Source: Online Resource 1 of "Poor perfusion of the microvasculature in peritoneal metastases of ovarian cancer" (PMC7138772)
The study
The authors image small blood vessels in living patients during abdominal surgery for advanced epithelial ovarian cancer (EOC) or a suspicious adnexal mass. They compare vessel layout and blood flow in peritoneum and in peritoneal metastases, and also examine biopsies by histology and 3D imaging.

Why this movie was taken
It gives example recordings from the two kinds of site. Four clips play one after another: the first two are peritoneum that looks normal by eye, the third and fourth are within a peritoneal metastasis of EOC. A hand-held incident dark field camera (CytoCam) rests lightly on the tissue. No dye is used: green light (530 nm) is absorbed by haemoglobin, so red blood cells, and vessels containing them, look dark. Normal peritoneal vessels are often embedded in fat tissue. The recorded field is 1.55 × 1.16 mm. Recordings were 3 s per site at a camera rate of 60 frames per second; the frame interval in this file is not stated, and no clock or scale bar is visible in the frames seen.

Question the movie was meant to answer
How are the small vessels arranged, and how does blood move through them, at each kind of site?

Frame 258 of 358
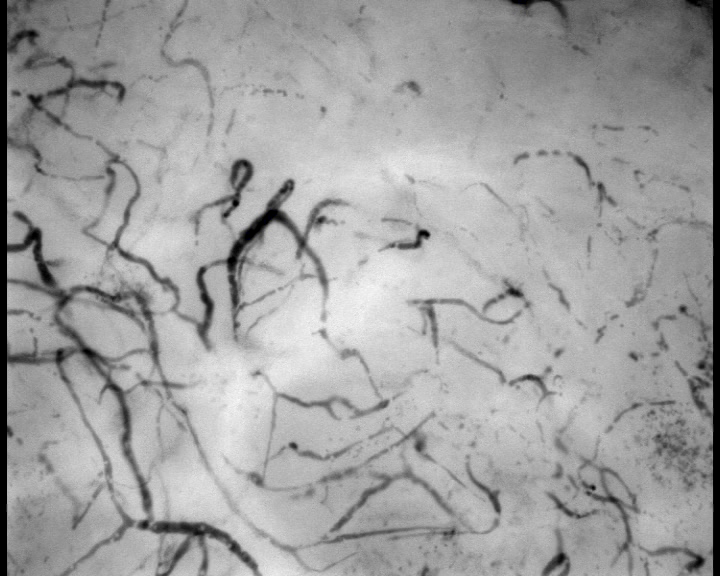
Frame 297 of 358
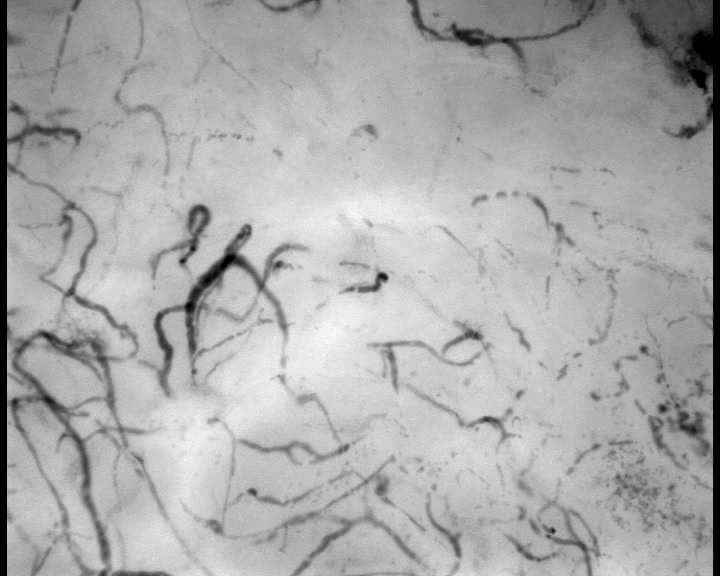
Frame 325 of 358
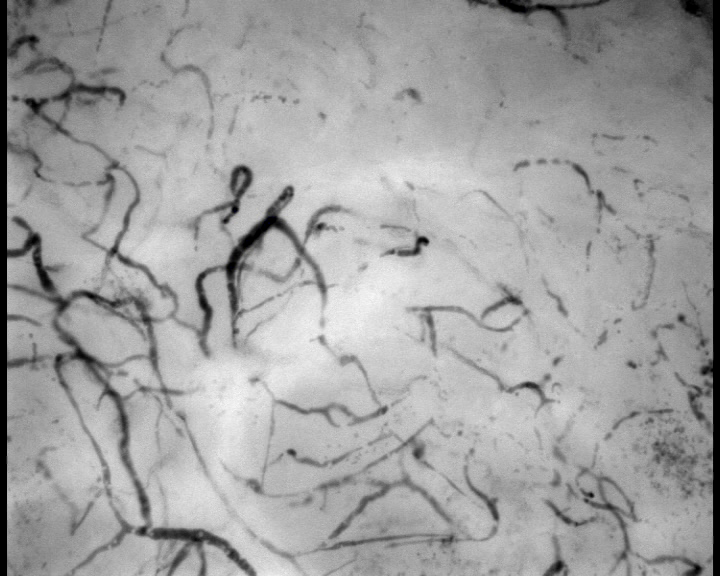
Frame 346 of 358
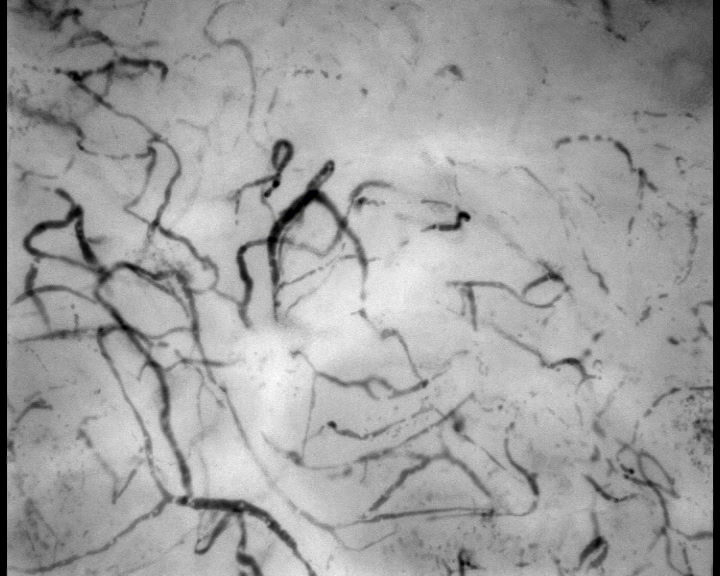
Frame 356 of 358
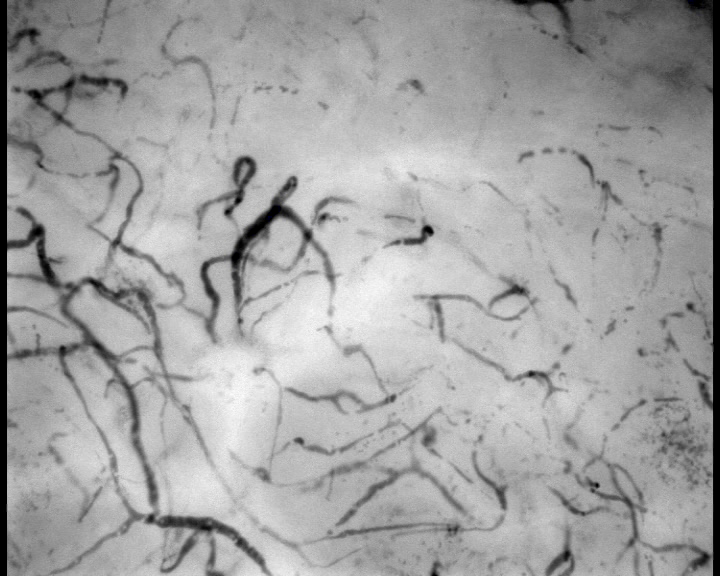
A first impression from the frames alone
Metastatic vessels are full of red cells but the blood is almost static. Seen: dark stretches and pale gaps stay at the same tissue positions while the whole field slides, in vessels up to about 20-30 µm wide. One limb only creeps, at about 1-2 µm per frame, and stops and restarts without a calibre change. In the peritoneal clips, vessels of similar size mostly stream. Inference: vessel density or haemoglobin contrast would overestimate oxygen and drug delivery here. Poor outflow, equal pressures across loops or high tissue pressure could cause it, and camera weight could do the same. The widest vessel itself is too dark to read.

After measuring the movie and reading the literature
Blood nearly stands still in metastasis vessels
In one recorded field of a living ovarian cancer metastasis, the small vessels hold red blood cells that hardly move, as the paper itself reports; why they do not move cannot be told from this movie.

The tests that would show why the blood stands still, controlled contact force, longer recording and a plasma tracer, could not be run. What follows is firm on the movement and open on the cause.

The first reader said the vessels of the fourth clip hold red cells that hardly move. That is right for most of them. Once the clip is registered to the tissue, dark stretches and pale gaps form vertical bands in space-time plots. None of 43 traced segments shows fast intensity change, against 8 of 42 in the other metastasis clip and 19 of 39 and 22 of 34 in the two peritoneal clips. Slow movement is commoner than 'static' suggests: with local landmark motion removed, 26 of 42 segments move less than 8 µm in the clip, and 16 move more. The left limb creeps and rests in bouts as described. The coil has too little texture to be sure of.

I asked whether the hand-held camera could be the cause, since the field slides under it. In one thin vessel the column travels 18 µm and comes back in step with the field while landmarks beside it stay within 3 µm. But only 2 of 42 segments in this clip follow the field strongly and 6 more weakly; in the third clip 5 of 42 do so weakly. Some third-clip columns also shift and then discharge as the field slides and turns, which is suggestive only. A flow onset in normal peritoneum at an image shift looked convincing in a few plots, but failed its count: 7 of 35 segments sped up, and other frames reach 8 by chance. So contact or tissue motion acts on a few vessels, and is not shown to cause the general standstill. Columns that move are not fixed clots; for the still ones, the authors' suggestion of thrombi remains open.

The finding is the paper's main result. Fig. 1D is this field, captioned sluggish or absent flow, and Table 2 gives 25.7% perfused vessels in metastases against 99.3% in peritoneum. The discussion already says that flow rather than vessel density limits delivery. All six figures were opened; Figs 4-6 hold no flow data. The nearest independent paper, fluorescein microscopy in carcinomatosis, finds 46% against 11% non-functional vessels, and contact pressure is a known hazard of hand-held microscopes. What remains new is small: to-and-fro movement of a few blood columns with the sliding field, of untested cause.

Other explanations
1. Contact pressure alone. For: a few columns move with the field; in clip 3 several columns shift when the field starts to slide and discharge near its turning point; without a stabiliser 0.25 N can stop or slow venular flow. Against: pressure was one of the authors' quality criteria; clip 4 shows no brisk flow although the field slides; melanoma vessels seen through skin before surgery were 53% non-functional. A common flow onset at frame 83 of clip 2 (normal peritoneum), visible in two or three traces, did not pass a count: 7 of 35 segments speed up and 3 of 35 slow, where the median frame gives 3 and another frame gives 8. Sole cause 0.2.
2. Thrombi, the authors' suggestion. Against for the moving columns only: they creep or go out and back. Not excluded for the still ones. 0.1-0.15.
3. Poor outflow, balanced loop pressures, leak or high tissue pressure: plausible, not separable here; these are forms of the intrinsic cause.
4. Flow too fast to see. Against: 0 of 43 with fast intensity change, and discrete plugs persist. <0.03.
5. Registration locking on the vessels. Against: local landmark residual median 0.9 µm in clip 4, while some columns move 15-38 µm beside still ones. <0.03.

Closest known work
Nearest: PMC7138772 (source, opened) reports this finding on this same clip; it has no registered space-time plots or column-versus-field measurements.
PMC7925603 (opened): human fluorescein microscopy in carcinomatosis, 40% ovarian; 46.0% versus 11.2% non-functional vessels, 120.9 versus 294.7 µm/s. Same conclusion, other method, mixed tumours.
PMC4757793 (opened): human melanoma, 49% of vessels non-functional, 53% through skin.
PMC2915944 (opened): contact force under a hand-held microscope stops or slows venular flow; sublingual, healthy volunteers.
PMC11433813 (title and opening only): probe pressure in skin OCT angiography.
What is left as new: only the field-coupled back-and-forth movement in a few columns, close to the known pressure artefact.

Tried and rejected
Flow onset in normal peritoneum at the image shift of frames 82-83: 7 of 35 faster, 3 of 35 slower; other frames reach 8 (median 3), and other large image shifts give 2-5 faster with 2-5 slower. Not beyond chance, claim dropped.
General coupling of columns to field movement: not supported, 8 of 42 and 5 of 42 at p<0.05 uncorrected.
Lag-20 persistence as a stasis score: fails in clip 1.
Scale change as a readout of pressing: under 0.6%, not decisive.
Automatic velocity in fast clip 2 vessels hits its search limit. Some border outlines contaminated checks and were removed in a check. Checks failed to give results. Speeds are per frame because the frame interval is not stated.

